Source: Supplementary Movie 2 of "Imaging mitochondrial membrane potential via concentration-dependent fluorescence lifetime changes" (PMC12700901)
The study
The authors use PK Mito Deep Red (PKMDR), a far-red, positively charged dye that stains the inner mitochondrial membrane, with fluorescence lifetime imaging microscopy (FLIM). They use its lifetime as a readout of mitochondrial membrane potential: more dye accumulates at higher potential and quenches itself, so a shorter lifetime is read as higher potential and a longer one as lower potential.

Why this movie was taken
It is a long time-lapse recording of living cultured L929 cells (a mouse fibroblast line) stained with PKMDR, made to follow mitochondria over time. No drug treatment is stated. It is a single panel; colour (blue, green, red) presumably encodes fluorescence lifetime, but no colour key is shown in the first and last frames and the text does not say which colour means long or short. The signal is from PKMDR-stained mitochondria. Images were taken every 15 s; the printed clock (min:s) runs from 00:00 to 47:15, frames 000 to 189. Scale bar 20 µm.

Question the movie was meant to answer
How does the PKMDR lifetime signal of mitochondria in a living cell behave over time, and does it differ between mitochondria?

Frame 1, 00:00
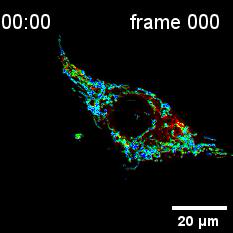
This L929 fibroblast keeps its mitochondria as a crowded network around the nucleus, with strands running into two tapering processes, where they can supply ATP locally. In each mitochondrion, the respiratory chain pumps protons out across the inner membrane, and the resulting voltage, negative inside, drives ATP synthesis and protein import. That voltage also draws in the cationic dye PKMDR; in HeLa cells an uncoupler reduces its uptake (PMC8161535). The more dye accumulates, the more it quenches itself and the shorter its lifetime.

No key is printed, but in the paper's companion movie purified mitochondria treated with succinate and FCCP move slowly into the range most mitochondria hold here, then abruptly dim and jump to the opposite end, presumably on energising and uncoupling. If the palette runs the same way, most mitochondria here have short lifetimes and high potential. Those in the outer part of the upper process have longer ones, suggesting lower potential, though few photons per pixel add scatter. The cell appears healthy, with threads and short segments packed at both ends of a dye-poor nucleus. A zone with few mitochondria beside the nucleus carries diffuse long-lifetime signal, which also rims the nucleus. This is probably dilute, little-quenched dye in other membranes, such as ER or Golgi, rather than a depolarised population.

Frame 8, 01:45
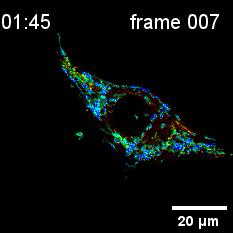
The cell keeps its overall shape while its mitochondria rearrange within seconds to a minute, as motor-driven transport and membrane remodelling would allow. A thread hugging the nucleus on the side facing the mitochondria-poor zone is nearly continuous for the first half minute, then becomes a row of short segments by 01:00 and stays so. This could be fission, but beading, or parts tilting out of focus, would look the same. On the opposite flank, thin mitochondria appear outside the main mass late in the interval, probably sliding along microtubules.

Lifetimes shorten across much of the network, while mitochondria in the outer upper process keep longer values, so the differences persist. Bleaching would relieve quenching and lengthen lifetimes, so it cannot explain this drift; dye still loading, or a rising potential, fits better. The cell also dims somewhat, which stronger quenching or a small focus change could cause. The long-lifetime patch at the cell edge flares by 00:30, then thins to a streak, more like moving membrane, perhaps a ruffle, than mitochondria losing potential.

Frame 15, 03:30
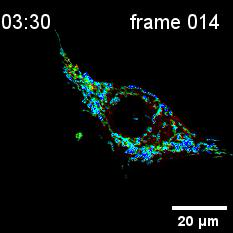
The mitochondria keep redistributing within a cell that barely changes shape, so transport and remodelling continue without a visible loss of the network. The row of segments along the nucleus still lines that border at 02:30. By 03:00 it has opened up, and at 03:30 an elongated mitochondrion runs from the nuclear edge to the cluster at the cell flank, with only scattered pieces left lower down. This uncoupled behaviour favours separate mitochondria over one beaded thread, though I cannot trace each piece; the elongated one could be a fusion product, neighbours aligning, or a mitochondrion tilting into focus.

The long thread under the opposite cell edge also parts by about 02:30, leaving a gap beside the mass in the process. The outlying loop below the main mass fades by 03:00, probably retracted or out of focus.

Lifetimes no longer drift clearly in one direction, and mitochondria in that process keep their distinct values while moving. This is hard to explain by bleaching alone and fits a lasting local difference, perhaps in potential.

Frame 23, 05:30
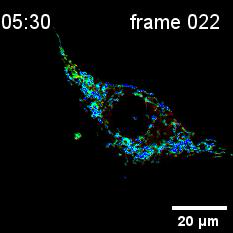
The cell goes on remodelling its mitochondria around the nucleus while its outline holds. At 03:45 the middle of the elongated mitochondrion at the nuclear edge switches to the long lifetime of the diffuse pool and brightens slightly, while a piece below it keeps a short lifetime. The long-lifetime patch fades over the next half minute. Quenched dye would behave this way if that stretch lost its potential, first unquenching and then leaking out, so a local depolarisation is more likely than a simple loss of focus. Dye-bearing membrane moving over it remains possible.

A mitochondrial segment appears along the adjacent nuclear border by 04:30, is longer at 04:45, and persists, so mitochondria are resupplying this border, probably by sliding along microtubules. On the opposite flank, the strand bridging the two main masses breaks into pieces by 04:30 and stays sparse, by fission or by parts leaving focus.

Mitochondria in the outer upper process still keep their longer lifetimes. The lower mass and the outer lower process shift further toward short lifetimes until about 05:30, so dye loading or a slow rise in potential probably continues there.

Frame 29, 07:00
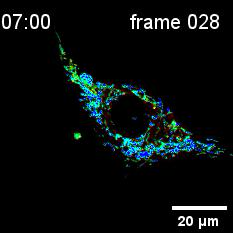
The cell keeps building up mitochondria along the upper nuclear border while its shape holds. The segment there lengthens into a nearly continuous strand by 06:15 and stays through 07:00, supporting the earlier idea of resupply. Meanwhile the long outer thread under the cell edge loses continuity from about 06:30, and its pieces come to lie closer to the nuclear strand. Mitochondria probably slide inward along microtubules and align there; fusion is possible, but the strands are too close together to show it. The strand's far end keeps a distinct lifetime from 06:30 to 07:00, so potential may differ along its length, though overlap with the diffuse pool could mimic this.

In the upper process, mitochondria gather into a rounded knot beside a strand of distinct lifetime that reaches toward the nucleus by 07:00. This strand may be moving inward or entering focus. From 06:15, thin mitochondria also extend from the lower mass into the mitochondria-poor zone.

Lifetimes show no sustained network-wide shift, so remodelling proceeds without evidence of collapsing potential.

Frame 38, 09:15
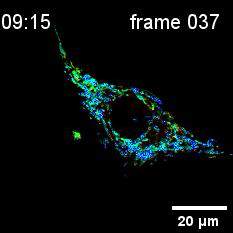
The cell is rebuilding mitochondrial links between its two main masses, so the network stays dynamic without visibly changing the cell's shape. On the flank where the bridging strand broke up at 04:30, thin segments line up from about 07:30. By 09:15 two roughly parallel threads span the gap, so the earlier loss was reversible. Mitochondria probably slid in along microtubules, perhaps fusing end to end, though threads returning to focus would look similar.

Along the upper nuclear border, the strand looks patchy at 08:00. By 09:00 a thin link reaches it from the upper process, and an inner and an outer strand run side by side with different lifetimes. This favours separate neighbouring mitochondria over a completed fusion there, and their potentials may differ, although dye in adjacent membranes could contribute.

The rounded knot in the upper process loosens by 09:15, suggesting a temporary cluster. Lifetimes show no clear network-wide shift, giving no sign of widespread depolarisation.

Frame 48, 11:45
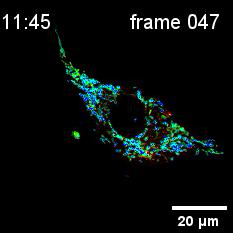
A dense cluster of mitochondria in the lower mass abruptly changes state while the rest of the network keeps its lifetime pattern. The cluster has short lifetimes at 10:30, takes an intermediate lifetime and brightens slightly at 10:45, reaches that of the diffuse pool in its core by 11:00, and recovers only in part by 11:45, when it is dimmer and broken into short segments with some long-lifetime residue. A step in lifetime, brief brightening and then dimming is what quenched dye should do when mitochondria depolarise and release it; in neurons, uncoupling releases the related dye TMRM into the cytoplasm and unquenches it (PMC3587568). Local depolarisation is therefore the likelier reading, and haze spreading to the cell edge may be the released dye. At 11:00, however, a thin line of similar lifetime also traces the opposite edge, so dye-bearing membrane contributes to some of this signal.

The link from the upper process to the nuclear strand breaks by 09:45–10:00 and stays open, so it was temporary; the strand then shortens, losing its long-lifetime far end. Across the flank, the paired threads reduce to one, by sliding, fission or leaving focus.

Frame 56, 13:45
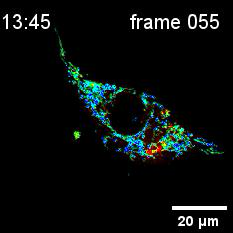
Lifetime flares keep appearing in the lower mass, while mitochondria elsewhere keep their usual range. One patch near the upper cell edge of this mass lengthens in lifetime at 12:30–12:45 and has largely recovered by 13:30. Then the area that flared around 11:00 changes again, slightly at 13:30 and strongly by 13:45, with haze reaching the nearby cell edge. At 13:45 the altered bodies have the size and sharp outline of mitochondria, and an adjoining one has an intermediate lifetime. This favours neighbouring mitochondria losing potential in turn, with the haze as released dye, over a ruffle crossing them. Recurrence at one site suggests that these mitochondria are locally stressed, though newly internalised dye-bearing vesicles remain possible.

Meanwhile the cell restores the upper nuclear link lost by 10:00: a thin, curved strand grows out from the upper process by 12:45–13:00 and nearly closes the gap by 13:30. Mitochondria probably slide along microtubules bending round the nucleus. On the border facing the mitochondria-poor zone, scattered segments line up into a nearly continuous arc at 13:45, by alignment, fusion or entering focus.

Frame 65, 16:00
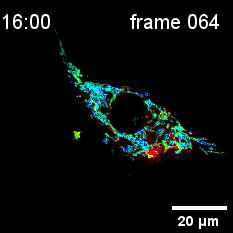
The cell now completes the upper nuclear link: the gap narrows by 14:30, and from 15:00 a thin arc of mitochondria runs almost unbroken around the top of the nucleus, lasting to 16:00. A second fine strand with a longer lifetime follows the border facing the upper process. Mitochondria are probably sliding along perinuclear microtubules, though fusion or entry into focus would look similar. The arc facing the mitochondria-poor zone instead breaks into scattered pieces by 15:00, so that alignment was temporary.

The flare in the lower mass only partly reverses: it shrinks from about 14:15 to 15:15, spreads along the cell edge by 15:30 and intensifies by 16:00. It also loses its sharp mitochondrial outlines and becomes a smooth patch, as if released dye were collecting in surrounding membranes. A small, separate flare appears at the edge of the upper process by 15:00–15:15, dims, and is nearly gone by 16:00, so these changes are not confined to one site. Local depolarisation fits both, with dye-bearing membrane as the alternative. Most other mitochondria keep short lifetimes, arguing against widespread loss of potential.

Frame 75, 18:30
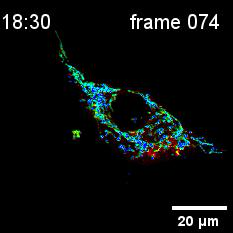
The cell loses the upper nuclear link again while its flare shifts and weakens, so both are changeable states rather than lasting rearrangements. The thin arc over the nucleus still nearly spans the gap at 16:30, but has parted from the upper process by 17:15. Its far part stays in place through 18:30 and the gap only narrows, which suggests local separation, by fission, sliding or leaving focus, rather than withdrawal of the whole strand. The fine strand facing the upper process also shortens to fragments.

In the lower mass, the flare weakens at its original site, strengthens inside the mass toward the lower process at 17:30–17:45, then breaks into smaller patches by 18:30. Mitochondria with short lifetimes lie among these patches, so the cluster was not lost. The new patch lies among mitochondria rather than along the cell edge, so potential loss passing to neighbouring mitochondria is at least as likely as moving dye-bearing membrane. Elsewhere lifetimes stay mixed, without a network-wide shift.

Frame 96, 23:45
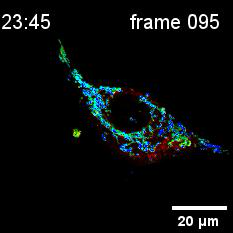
The lower mass goes through the largest flare so far, and many mitochondria appear to lose potential together. The flare strengthens from about 19:00. At 20:15, short and ring-like mitochondria at the base of the lower process, still at short lifetimes at 20:00, shift to intermediate ones and then to long ones by 20:30, while this base brightens by about a third. At the peak more than a quarter of the cell's signal is at the long-lifetime end. Recognisable mitochondria that change and brighten within 30 seconds fit depolarisation and unquenching, with the surrounding haze as released dye. The haze weakens by 23:00, but the ring-like mitochondria keep an intermediate lifetime through 23:45, suggesting incomplete repolarisation, though residual haze could add to it. In other cells, stressed mitochondria can round into rings.

Mitochondria just beyond, in the lower process, cluster by 23:00 at the shortest lifetimes in the cell, so neighbours differ sharply. Others gather near the tip of the upper process from 22:45, with longer lifetimes than those behind them. The far part of the upper nuclear arc is lost by 23:45, while the long thread under the cell edge beside the lower mass breaks into pieces, by fission, sliding or leaving focus.

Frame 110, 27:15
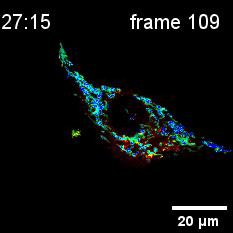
The ring-like mitochondria at the base of the lower process recover part of their former lifetime, so whatever struck them is partly reversible. Their cluster is still clearly distinct at 25:00 and moves toward the network's usual range by 26:00–26:45, without fully reaching it. Partial repolarisation and dye re-uptake would do this, although fading haze could help.

The disturbance moves rather than ends. As the broad haze weakens, small spots of long lifetime appear near the cell edge from 25:00 and spread through the lower mass by 26:45–27:15. Unlike the haze, many lie on or beside short, partly ring-like mitochondria. This strengthens the case for unsynchronised depolarisations of single mitochondria, but dye-bearing vesicles touching them remain possible.

In the upper process, the mitochondria gathered near the tip now form a compact cluster, set apart from those behind it by a thinly populated neck and keeping longer lifetimes, so probably a lower potential. The strand along the nuclear flank thins and breaks by 26:45, by fission, sliding or leaving focus, while the opposite strand lengthens over the nucleus. The outer lower process keeps its short lifetimes, so the stress, if that is what it is, remains local.

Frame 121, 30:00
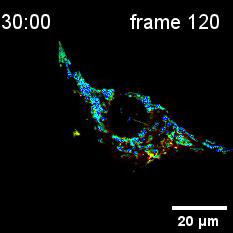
The cell keeps one patch of altered mitochondria at its lower edge while the haze around it fades. From 27:15 to 30:00 the patch keeps long lifetimes at nearly the same site, with a small spike pointing outward from about 28:00. Some short mitochondria nearby keep short lifetimes. This persistence weakens my idea of only brief depolarisations: a few mitochondria may hold a lasting lower potential, although a dye-bearing membrane protrusion or vesicle cluster would look the same. More altered spots remain toward the lower process at 30:00, and the side of the lower mass nearest that process drifts as a whole toward longer lifetimes, so recovery is incomplete. The compact cluster near the tip of the upper process also stays distinct from its shorter-lifetime neighbours.

Transport continues elsewhere. By 30:00 a long thread spans the former gap into the lower process, probably after sliding or fusion. The strand over the nucleus gathers into a thicker cluster, while its neighbour in the upper process compacts beside the nuclear edge, leaving only faint pieces between them. From about 28:30 a thin filament extends across the nuclear area and lasts to 30:00, probably a mitochondrion above or below the nucleus, or one in a nuclear fold.

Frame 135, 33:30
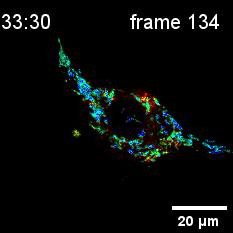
A compact group of mitochondria over the nucleus abruptly changes state, away from the lower edge where the persistent patch sits. It keeps short lifetimes through 33:00, takes intermediate ones at 33:15, and by 33:30 several members have reached long lifetimes within a haze like the diffuse pool, while the cluster brightens by about a third. A stepwise shift within 30 seconds, with brightening and the mitochondria still recognisable, fits abrupt depolarisation that unquenches dye and releases it into nearby membranes. In heart cells, light-induced oxidative stress can do this by opening the permeability pore (PMC9146742), but nothing here reports the cause, and PKMDR is less phototoxic than MitoTracker dyes (PMC8161535). A ruffle or vesicles arriving over the cluster are less likely, but not excluded.

At the lower edge, the spike is lost by about 31:45, but altered mitochondria or dye-bearing membrane remain at its base, and the lower mass goes on drifting toward longer lifetimes. The long thread into the lower process breaks by 31:15, and the strand along the nucleus beside the lower mass splits into patches, by fission, sliding or leaving focus. Most mitochondria in both processes keep their lifetimes.

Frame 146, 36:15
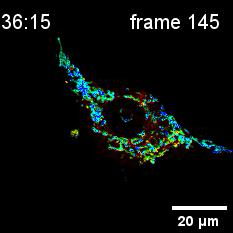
The nuclear cluster that changed at 33:30 recovers unevenly, so whatever struck it is only partly reversible. Haze and long lifetimes weaken by 34:45, although the whole cell is dim around 34:30, probably from a focus shift. At 35:00–35:30 several members lengthen in lifetime and brighten again, including the end nearest the upper process, before some move back toward the usual range by 36:15. By then the cluster is dimmer than at 33:30 and haze remains. A second round of depolarisation followed by partial repolarisation and net dye loss would produce this; moving dye-bearing membrane could still contribute. The persisting haze argues against reading it as a direct measure of their potential.

The cluster also loosens: by 36:15 a thin strand extends over the nucleus toward the upper process, with separate segments behind it, probably drawn along microtubules. A thread reconnects the lower mass to its process by 35:45, so the break at 31:15 was reversible. The lower mass looks more net-like by 36:15, through fusion, sliding or better focus. Many of its members now show intermediate lifetimes while the outer parts of both processes keep theirs, so regional differences persist.

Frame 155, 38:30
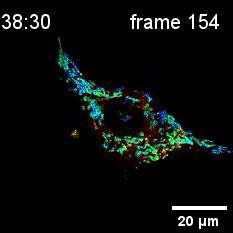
The cell breaks one mitochondrial bridge while nearly closing another. At 36:15 a beaded thread still joins the upper-process mass to the lower mass along the nuclear flank. By 37:00 it has become curled segments, and from 37:30 a gap separates the masses, holding mostly diffuse signal at 38:30. The pieces gather at the lower mass, suggesting fission or detachment, then sliding along microtubules. Over the nucleus, a thin strand extends from the upper process by 38:30, leaving only a narrow gap.

Where the upper-process mass forks beside the nucleus, mitochondria take an intermediate lifetime at 36:30, reach a long one by 36:45–37:30 and dim by 38:00, leaving a thinner junction. Depolarisation with dye loss fits this order. Similar spots in the lower mass at 37:00 largely fade by 37:30. The nuclear cluster that flared at 33:30 keeps recovering: its strand holds mostly short lifetimes from 37:30, while haze remains beside it, so the two appear separate.

The lower mass breaks into short, rounded segments with haze between them, so its net-like state at 36:15 was temporary. Mild stress could drive this fragmentation, but focus may contribute; the outer parts of both processes keep their lifetimes.

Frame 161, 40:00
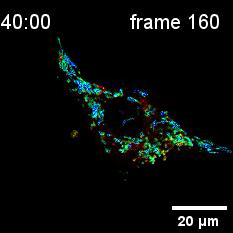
The cell has not yet completed the mitochondrial bridge over the nucleus. The strand from the upper process breaks into short pieces from about 39:00, while its partner across the gap compacts into a short rod by 39:30. The gap is still open at 40:00. Fission or sliding could explain this, as could tilting out of focus. The nuclear flank gap also persists, holding only scattered fragments.

Brief lifetime changes continue at separate edges. On the upper edge of the lower mass, a short mitochondrion-like body takes an intermediate lifetime at 38:45 and a long one at 39:00, then dims as the site recovers by 39:30. Beside the upper process, another flare appears abruptly at 39:30 with local brightening and weakens by 40:00. The stepwise change in a recognisable body, then dimming, favours single mitochondria losing potential and dye, though dye-bearing membrane at these edges remains possible. Neighbouring mitochondria keep short lifetimes, so the loss does not spread.

Over the nucleus, a curled signal becomes a thin, curved filament from 39:15, probably one mitochondrion straightening or reorienting above, below or within a nuclear fold. The lower mass stays fragmented, without a network-wide lifetime shift.

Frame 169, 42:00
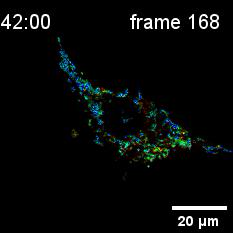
Mitochondria in the lower process lose their short lifetimes abruptly near its base, in the clearest single event of this kind. One or two elongated mitochondria look usual at 40:00, take an intermediate lifetime at 40:15 while this base brightens by about 30%, and reach a long lifetime at 40:30–40:45 with their outline still sharp. From 41:00 they blur into a fading streak that is nearly gone by 41:45. Threads lying right beside them, and mitochondria farther out, keep short lifetimes throughout.

This order fits depolarisation: dye unquenches, then leaks out until the mitochondrion can no longer be seen. A membrane sweeping across would probably have altered the parallel threads too, so it is unlikely. Few mitochondria remain at that base by 42:00, so there is no sign that these repolarised. The whole cell also dims, probably through focus, but by only about a third, while this base loses more than half its signal. What triggered the event is not reported; light stress or pore opening are guesses.

The flare beside the upper process strengthens again at 40:15–40:30 and fades by 41:00, and the bridge over the nucleus stays open. Other upper-process mitochondria keep their lifetimes, so the change is not cell-wide.

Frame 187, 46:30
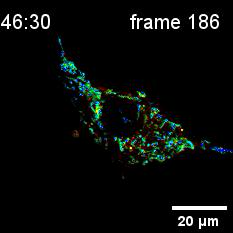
The cell rebuilds a mitochondrial strand over the nucleus. Short segments line up across the gap by 44:15, reach the far side by 45:00, and at 46:30 form a thin, nearly unbroken strand, now at longer lifetimes than its pieces had at 42:00. Gradual filling by separate pieces suggests sliding along perinuclear microtubules followed by alignment; end-to-end fusion is possible but cannot be shown here.

The opposite flank loses continuity: the row of segments below the nucleus thins, leaving scattered pieces between the upper-process mitochondria and the lower mass.

Near the tip of the upper process, a few mitochondria in the rounded cluster shift to a longer lifetime at 45:00–45:30 and fade, another brief local event. Closer to the nucleus, upper-process mitochondria drift toward an intermediate lifetime, most clearly at 46:30, while the lower process keeps its short values. That contrast argues against uniform bleaching and suggests a regional fall in potential, though nearby dye-bearing membrane could contribute, and the whole cell brightens then, probably through focus. The base of the lower process stays sparse, with no sign of recovery there. The lower mass remains fragmented with haze between its segments.

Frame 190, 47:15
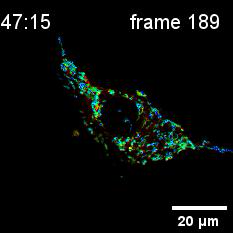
The cell loses its newest mitochondrial bridge almost at once: the strand over the nucleus divides into separate pieces by 46:45, and clear gaps remain at 47:15. The pieces stay nearly in place, so this looks like neighbours losing contact, fission or parts leaving focus. A thin thread meanwhile rejoins the lower mass to its process by 47:15, with the process's short lifetimes retained farther out, so that sparse base is being resupplied, probably by sliding along microtubules.

On the nuclear border facing the upper process, a small group of mitochondria shifts further toward the diffuse pool's long lifetime from 46:45 and stays altered to the end, while its neighbours change less. Local loss of potential is the likelier reading, but similar haze spreads along the nearby process edge at 47:00, so dye-bearing membrane may contribute.

The cell ends intact, with its shortest lifetimes, and so probably its highest potential, in the outer lower process, and longer ones in the lower mass and the inner end of the upper process.

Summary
This L929 fibroblast's respiratory chains keep the mitochondrial interior negative, which draws in PKMDR. Accumulated dye quenches itself, so a shorter lifetime is read as higher potential. Throughout, mitochondria surround the nucleus and enter two processes, while motors, membrane remodelling and probably fission and fusion rearrange them within minutes. Links over the nucleus form and break repeatedly: complete by 15:00, parted by 17:15, rebuilt by 46:30, broken by 46:45. Mitochondria also gather near the tip of the upper process from 22:45. Focus changes may account for some gaps.

Lifetimes first shorten across much of the network, until about 06:00. Local flares to long lifetime then recur, at 10:45, 33:15–33:30 over the nucleus and 40:15–40:45 at the base of the lower process. The largest fills the lower mass and peaks at 20:15–20:45, with more than a quarter of the cell's signal at the long-lifetime end. Afterwards the lower mass drifts to longer lifetimes and ends as short segments with haze between them, while the outer lower process keeps the shortest. The cell remains intact, without network-wide collapse.

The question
The movie answers this largely. PKMDR lifetime differs between mitochondria and regions, and changes on two timescales: slow drift over tens of minutes, and local steps within about 30 seconds. The companion movie of purified mitochondria treated with succinate and FCCP gives the probable direction, so the flares are falls in potential, if the palettes match. In several flares recognisable mitochondria lengthen in lifetime, brighten, then dim, as unquenching and dye loss predict; some recover in part, others vanish.

No uncoupler calibrates this cell, so values in millivolts cannot be given. Haze, focus, few photons and bleaching can also shift apparent lifetime.

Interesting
1. A small body outside the cell, perhaps a detached fragment, drifts steadily toward long lifetimes between 00:00 and 47:15, fading in the second half. Bleaching or dye loss could cause this, so the cell's late drift in the same direction need not be a change in potential. The early drift is opposite, so bleaching cannot explain it. Compare shorter light exposure, fixed cells and uncoupled cells.

2. Mitochondria change singly or in groups, as at 20:15, 33:30 and 40:15. I have fairly high confidence in depolarisation at 40:15, where parallel threads stay unchanged, and moderate confidence elsewhere. The trigger is unknown; light stress opening the permeability pore, as in heart cells (PMC9146742), is a guess. Add an ER marker, use TMRM as a second potential dye, and test cyclosporin A, antioxidants and lower light.

3. The outer lower process holds the shortest lifetimes from about 22:00. In the paper's neuron movie, mitochondria far from the cell body also lie nearer the short-lifetime end than those within it. Distance from the nucleus may therefore go with higher potential, but the cluster near the tip of the upper process had longer lifetimes than its neighbours, so position alone does not decide. Map lifetime against distance in many cells.

